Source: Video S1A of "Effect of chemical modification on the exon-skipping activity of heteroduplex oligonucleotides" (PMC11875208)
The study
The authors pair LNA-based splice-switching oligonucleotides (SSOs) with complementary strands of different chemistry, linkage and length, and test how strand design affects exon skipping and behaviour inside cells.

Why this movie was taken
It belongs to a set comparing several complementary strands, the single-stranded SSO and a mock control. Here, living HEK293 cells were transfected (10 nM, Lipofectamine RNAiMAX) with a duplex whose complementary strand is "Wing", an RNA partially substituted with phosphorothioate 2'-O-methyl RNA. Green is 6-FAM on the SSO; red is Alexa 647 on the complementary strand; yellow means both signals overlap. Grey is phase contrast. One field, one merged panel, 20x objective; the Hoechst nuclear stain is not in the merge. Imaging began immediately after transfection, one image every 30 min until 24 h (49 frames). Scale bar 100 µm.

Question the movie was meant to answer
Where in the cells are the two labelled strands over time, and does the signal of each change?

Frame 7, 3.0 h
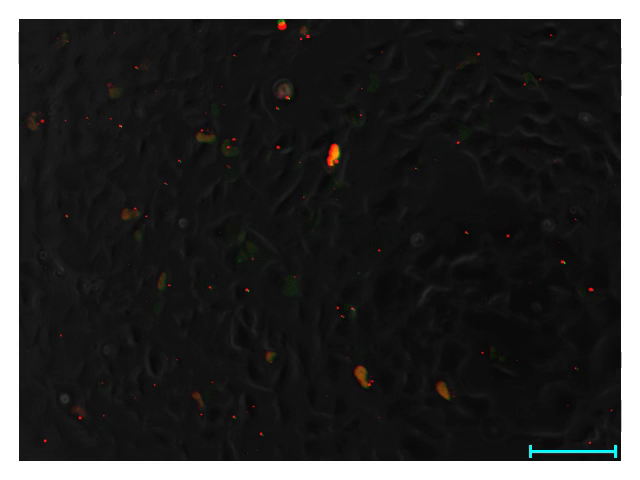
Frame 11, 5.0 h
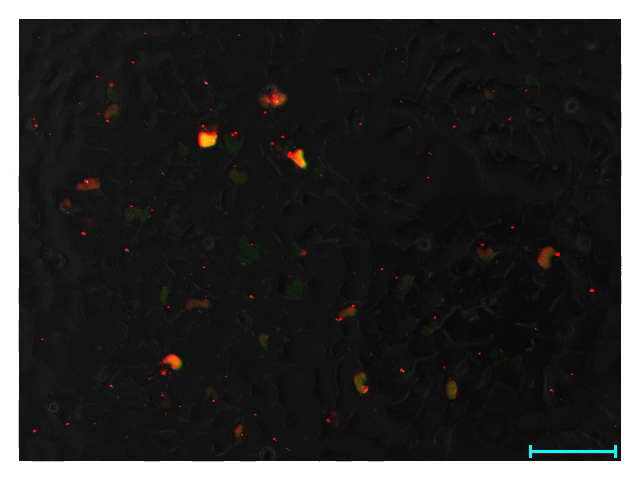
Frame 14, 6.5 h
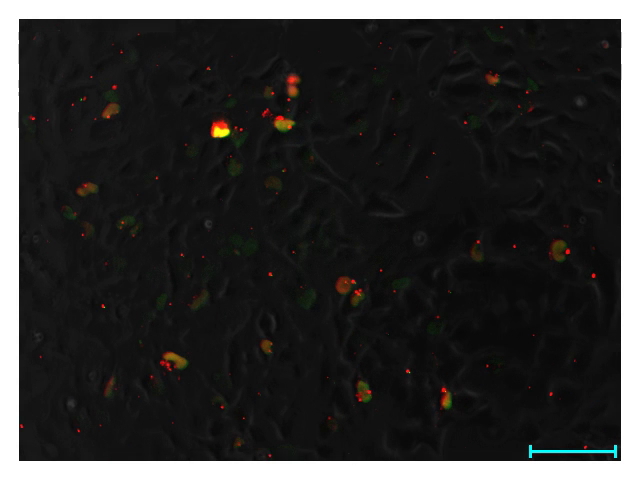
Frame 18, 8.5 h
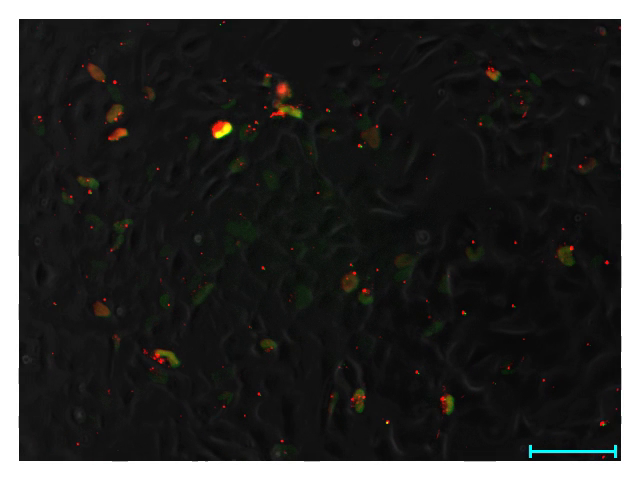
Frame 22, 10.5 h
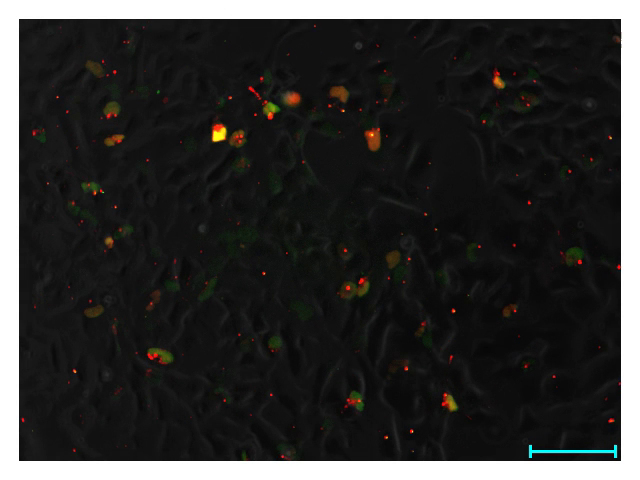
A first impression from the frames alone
Spots that show 6-FAM as well as Alexa 647 may be the ones about to release, while Alexa 647-only puncta stay silent for hours. Seen: several bursts come from a compact spot that already carried clear 6-FAM (2.0-2.5, 4.0-4.5, 7.5-9.5 and 14.5 h, the last from the notes). The far commoner Alexa 647-dominated puncta next to aged nuclei persist for hours. Inference: 6-FAM appearing in a punctum could report neutralisation, leak or loosening of the particle before rupture, which would make it a predictor of productive release. Spot size is a strong confounder, since larger loads are brighter in both channels, and examples were picked because they burst.

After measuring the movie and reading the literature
Two-colour particles release more often than red-only ones
Before a cell suddenly filled with oligonucleotide, the particle beside it usually (120 of 151 events, five movies) showed more of the drug strand's green dye than equally red particles elsewhere, but most two-colour particles did not release soon after, and the cause was not tested.

What the claim needs but this movie cannot give comes first: no pH-insensitive dye, no membrane-damage marker and no imaging faster than 30 min. What follows is a correlation.

Cells here often fill abruptly: a dark cell turns red-green within one interval, usually with a spot nearby. The first reader noticed that several such spots already showed green (6-FAM, drug strand) besides red (Alexa 647, partner strand). Three of the four named cases hold. The olive body at 15 h is mainly a shrinking cell.

To avoid hand-picking, I detected sudden fillings from cell-scale red alone and read the spots one frame earlier. In the main movie, spots with clear green preceded a filling in 23 of 461 spot-frames, spots with almost none in 8 of 2507. Bright spots are greener, so size explains part. Against spots of equal red at similar times, the source was still greener in 33 of 37 main-movie events and 120 of 151 over five movies. R2, R4 and R5 agree; R6 does not clearly (21 of 36). From four frames earlier, the same places show no significant excess. A stricter match shrinks the effect to 0.63, and a looser one to 0.58.

It is a weak forecast. About 95% of double-labelled spots in the main movie have no filling beside them in the next frame, 35 tracks stayed green for 4 frames or more with no nearby burst, and 28 of 202 bursts had only red-dominated spots nearby.

Does green appear as the particle loosens? One spot did switch, but in most sources with a history green did not climb. Freshness is the leading account: sources are mostly newly seen and green becomes rarer with age. Yet among first-seen spots alone 66 of 86 sources were still greener, so age at this resolution is not the whole answer. Debris is less likely as the cause, because controls at places shown to hold cells give 117 of 151.

The source paper reports red granules and yellow overlap but links no spot's colour to release (Figs 3, 4, S2A, S3). The nearest study, PMC7933600, saw dye changes in heteroduplex vesicles at the moment of release from early endosomes. What is left as new is the unselected, brightness-matched comparison up to an hour ahead. It is modest, with a probably ordinary cause.

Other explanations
1. Particle size alone, ~15%. Real confounder (AUC 0.80), but 120 of 151 remain greener after red matching. Red may be self-quenched (cell gain ~8-12 times spot red; other particles may contribute), so matching by red is imperfect.
2. A particle state other than age (packing, still-paired cargo, neutral lumen) that favours release, ~15%. Fits the excess among first-seen spots; nothing here measures it.
3. Green APPEARING reports leak just before rupture (first reader's mechanism), ~7%. One clear case (upper middle). Median green change from two to one frames before a burst: x1.13 main, 1.00 R2, 0.93 R4, 0.83 R5, 0.75 R6; a rise >1.5-fold in 32% of main tracks against 14% of controls, but 11-13% in the others against 6-13%. Events shorter than 30 min would be missed.
4. Focus or channel offset (1-2 px), ~8%. Wide aperture and field-radius matching weaken the effect to 0.63 but leave it.
5. Red-only controls are debris off cells, ~5%. With controls limited to places that filled at another time or show nuclear green, 117 of 151 sources are still greener. This is a proxy, not cell outlines.
6. Hand-picked examples: rejected; detection ignored spot colour.

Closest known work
Nearest: PMC7933600 (opened). Lipid-transfected DNA/RNA heteroduplex imaged every 30 s: in a releasing vesicle the quenched partner-strand dye suddenly appears with a transient AF647 rise, almost simultaneously with release, from RAB5A-positive early endosomes; partner strand later collects in lysosomes. Same: heteroduplex, vesicle dye change tied to release. Differs: FRET pair and seconds. Left as new: an unselected, red-matched comparison of spots beside release with silent spots 0.5-1 h ahead, without a FRET pair.
PMC4482072 (opened): FRET siRNA, early burst then slow release, partly degraded perinuclear pools; no spot-colour predictor in passages read.
PMC9968291 (opened): discrete galectin-9-marked lipoplex releases; AF647-siRNA.
PMC12217163 (opened): a subset of particles damages endosomes, mainly Rab5+; cites early-to-maturing endosomes for transfection lipid. No two-strand colour predictor in passages read.

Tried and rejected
The looser lag test (0.58; R6 below 0.5 throughout) was replaced because filled cells' green nuclei contaminate control spots; it remains a weaker result. Frames 37-41 were first excluded for suspected global brightening; the strict filter shows no burst surge there and including them changes nothing. Loss of green after release could not be separated from nuclear glow. Burst colour follows spot colour only weakly (Spearman 0.30 pooled; not significant in R2 and R4), so bursts cannot be assigned to single spots with confidence.

